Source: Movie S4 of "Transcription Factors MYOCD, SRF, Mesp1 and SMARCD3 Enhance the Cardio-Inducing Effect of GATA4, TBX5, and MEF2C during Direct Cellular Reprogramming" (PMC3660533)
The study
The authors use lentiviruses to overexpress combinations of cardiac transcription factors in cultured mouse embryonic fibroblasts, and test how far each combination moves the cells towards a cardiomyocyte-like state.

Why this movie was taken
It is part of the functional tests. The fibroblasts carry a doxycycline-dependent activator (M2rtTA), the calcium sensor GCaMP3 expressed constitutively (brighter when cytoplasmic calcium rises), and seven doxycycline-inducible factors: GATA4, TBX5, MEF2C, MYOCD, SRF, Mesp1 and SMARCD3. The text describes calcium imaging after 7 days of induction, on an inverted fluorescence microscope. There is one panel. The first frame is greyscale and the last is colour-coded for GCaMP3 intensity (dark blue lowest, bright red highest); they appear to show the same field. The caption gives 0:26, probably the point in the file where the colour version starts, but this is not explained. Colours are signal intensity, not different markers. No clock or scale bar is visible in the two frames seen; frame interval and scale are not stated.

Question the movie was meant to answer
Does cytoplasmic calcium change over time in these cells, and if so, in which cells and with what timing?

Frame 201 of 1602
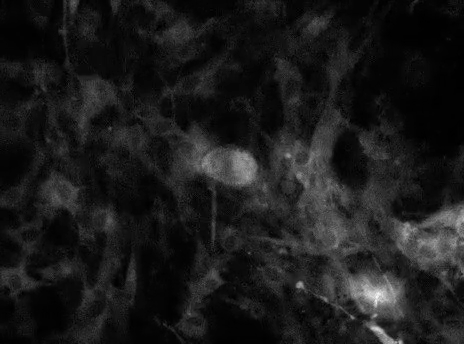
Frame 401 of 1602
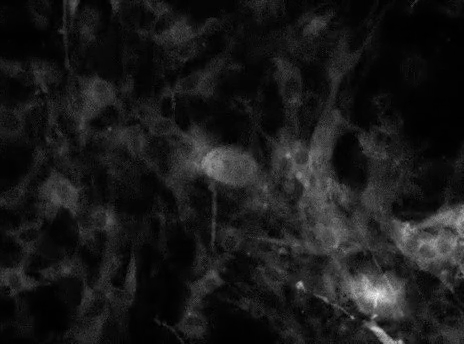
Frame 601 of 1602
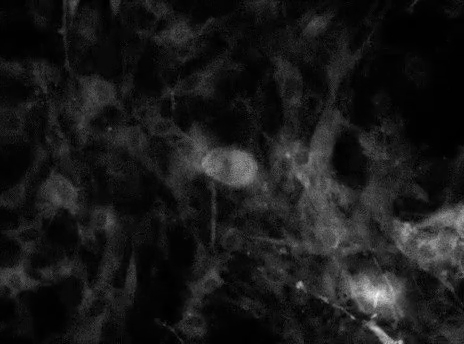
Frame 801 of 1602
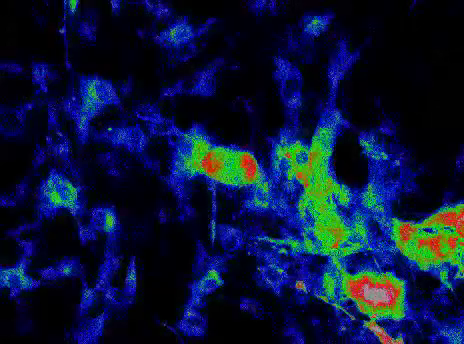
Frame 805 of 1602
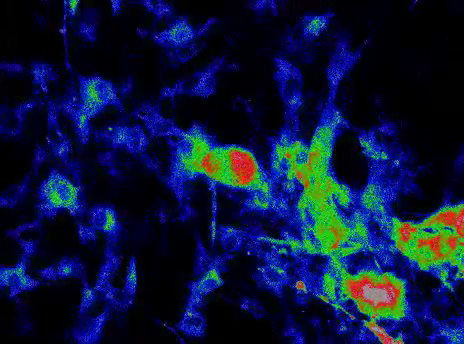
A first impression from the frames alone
Sharp mid-cell edge to the tip-side bright zone: internal barrier, or two closely joined cells. Frames show: at 201, 412, 458, 601 and 778 the bright tip-side zone ends at a fairly sharp boundary crossing the cell at roughly mid-length, and the notes report a slower, weaker front beyond it. Inference: a moving front seen at several phases should stop at varied positions, so similar positions hint at a pause. Causes could be a nucleus, a change in store density, or an unresolved boundary between two apposed cells or recent daughters, with calcium or IP3 crossing through gap junctions. That last case would turn the intracellular wave into an intercellular one and change the notes' reading that the cell is uncoupled.

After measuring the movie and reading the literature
Calcium wave slows mid-cell, probably not a border
In one reprogrammed mouse cell, repeated calcium waves slow to about half speed at the same central spot but pass along the cell's edges with little delay, which argues against a straight border between two cells; what causes the slowing is not known.

The main limits come first. This is one cell in one recording, and the tests that would name the cause (nuclear, membrane and connexin 43 stains, a gap-junction blocker) cannot be run on it. A waveform test for a nucleus was run and came out weak.

The oval cell fires a train of calcium waves from its right-hand tip to its process side. The first reader saw, in stills, that the bright zone often ended near mid-cell, and suspected an internal barrier or two joined cells.

A fixed slow site is real. All 24 waves cross the cell, and in 23 of 24 the slowest place lies within the same 8 pixels. Speed falls from about 2.5 to 1.2 pixels per frame, then rises again. The colour half replays the same recording in different encoding and agrees.

A sharp fixed edge is not. The front never stops, and its edge in the flagged frames spans about 8 pixels; in other stills it lies from one end of the cell to the other.

The slowing is central. At the slow site the three middle strips are 2.7 to 4.0 frames late, while the two lowest-delay edges and the third outer strip are late by 0.0 to 0.6 frames. A simulated border across the whole width, with blur and the movie's own noise, would make those strips 2.5 to 3.3 frames late; a simulated central-only delay matches much better. This disfavours a flat border between two cells, to about 10%. It does not exclude a curved or partial border, or cells overlapping in depth: the delay is asymmetric, only partly recovered, and amplitude stays lower beyond the slow site.

The cause is inferred. A nucleus or perinuclear zone is my leading choice at about 45%: the site overlies a dim patch and signals there are smaller and rise slightly more slowly. But the patch is faint, a second one has no slowing, and the area to its left has an even smaller, slower-decaying signal. Fewer calcium stores, or projection through a thick round cell, remain open.

Crossing also takes longer after a short rest (rho -0.86, 22 waves), but the tip half behaves similarly in relative terms, so this looks like general recovery and not a junction.

Neither S2 nor S3 shows the effect, though I did not measure front speeds there. The paper shows this moving zone in Fig. 6G and an averaged trace in Fig. 6L, without front kinetics. Slower waves in the nucleus of stem-cell-derived myocytes are published. This is a modest single-cell example of a known kind.

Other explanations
1) Local change in calcium stores, release sites or indicator in one cell, no nucleus needed, about 25%. For: amplitude falls from 0.81 to about 0.5 across the slow zone and stays low, and transient half-width stays wide beyond it (12.5 to 15 frames). Cannot be separated from the nucleus without stains.
2) Two apposed cells or daughters joined by gap junctions, about 10%. For: one fixed slow site, lower amplitude and wider transients persist beyond it, excess delay only partly recovered. Against: outer strips lack the delay that a simulated full-width septum produces (0.0-0.6 measured, 2.5-3.3 expected); no line in baseline; a step model predicts a width peak at the junction (15-17 frames) where the data rise to a plateau. A curved, partial or overlapping-in-depth border is not excluded.
3) Projection of a 3-D front in a thick round cell, out-of-focus light, about 15%. Could produce slower centre and earlier edges; no depth information to test it.
4) Compression or display artefact, about 5%: the colour half agrees, though block edges at x=224 and 240 can sharpen edges in single stills.
5) Sampling of stills: contributes to the impression of one repeated boundary.

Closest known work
PMC6466844 (opened, passages) is nearest: in human stem-cell-derived ventricular myocytes, propagating calcium waves show lower velocity and slower rise and decay in the Hoechst-marked nucleus. Same: local slowing during a wave. Differs: nucleus identified, confocal, other cell type. Left as new: only that one reprogrammed fibroblast shows a fixed central slow site, with delay depending on preceding interval; cause unknown.
PMC6373492 (opened, passages): nuclear calcium in rat ventricular myocytes is delayed and decays slowly, attributed to diffusion; paced transients, not waves.
PMC3660533 (source, opened, passages): wave stills of this cell, no kinetics.
PMC6312409, PMC2928752 (not opened, abstracts only): intercellular waves via gap junctions in cochlea and astrocyte model.
PMC3935923 (not opened): GCaMP reporter in reprogrammed cells.
The search covers only openly licensed titles and abstracts, so older wave-velocity papers may be missed.

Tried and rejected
A pause at a fixed line (front keeps moving). A flat full-width septum (simulated control would be detected; not seen). A two-compartment step (predicts a width peak not seen). Codec as main cause. Interval dependence as a barrier signature (tip half similar; following interval null). A nuclear waveform at the dim patch: came out weak, not distinct from its left neighbour. S2's hole as a nuclear positive control: failed to settle it, baseline in the hole (37) lies between two ring samples (54 and 27) and decay does not differ. Steepest-edge histogram not used for dwell times, biased by static brightness at the left end.

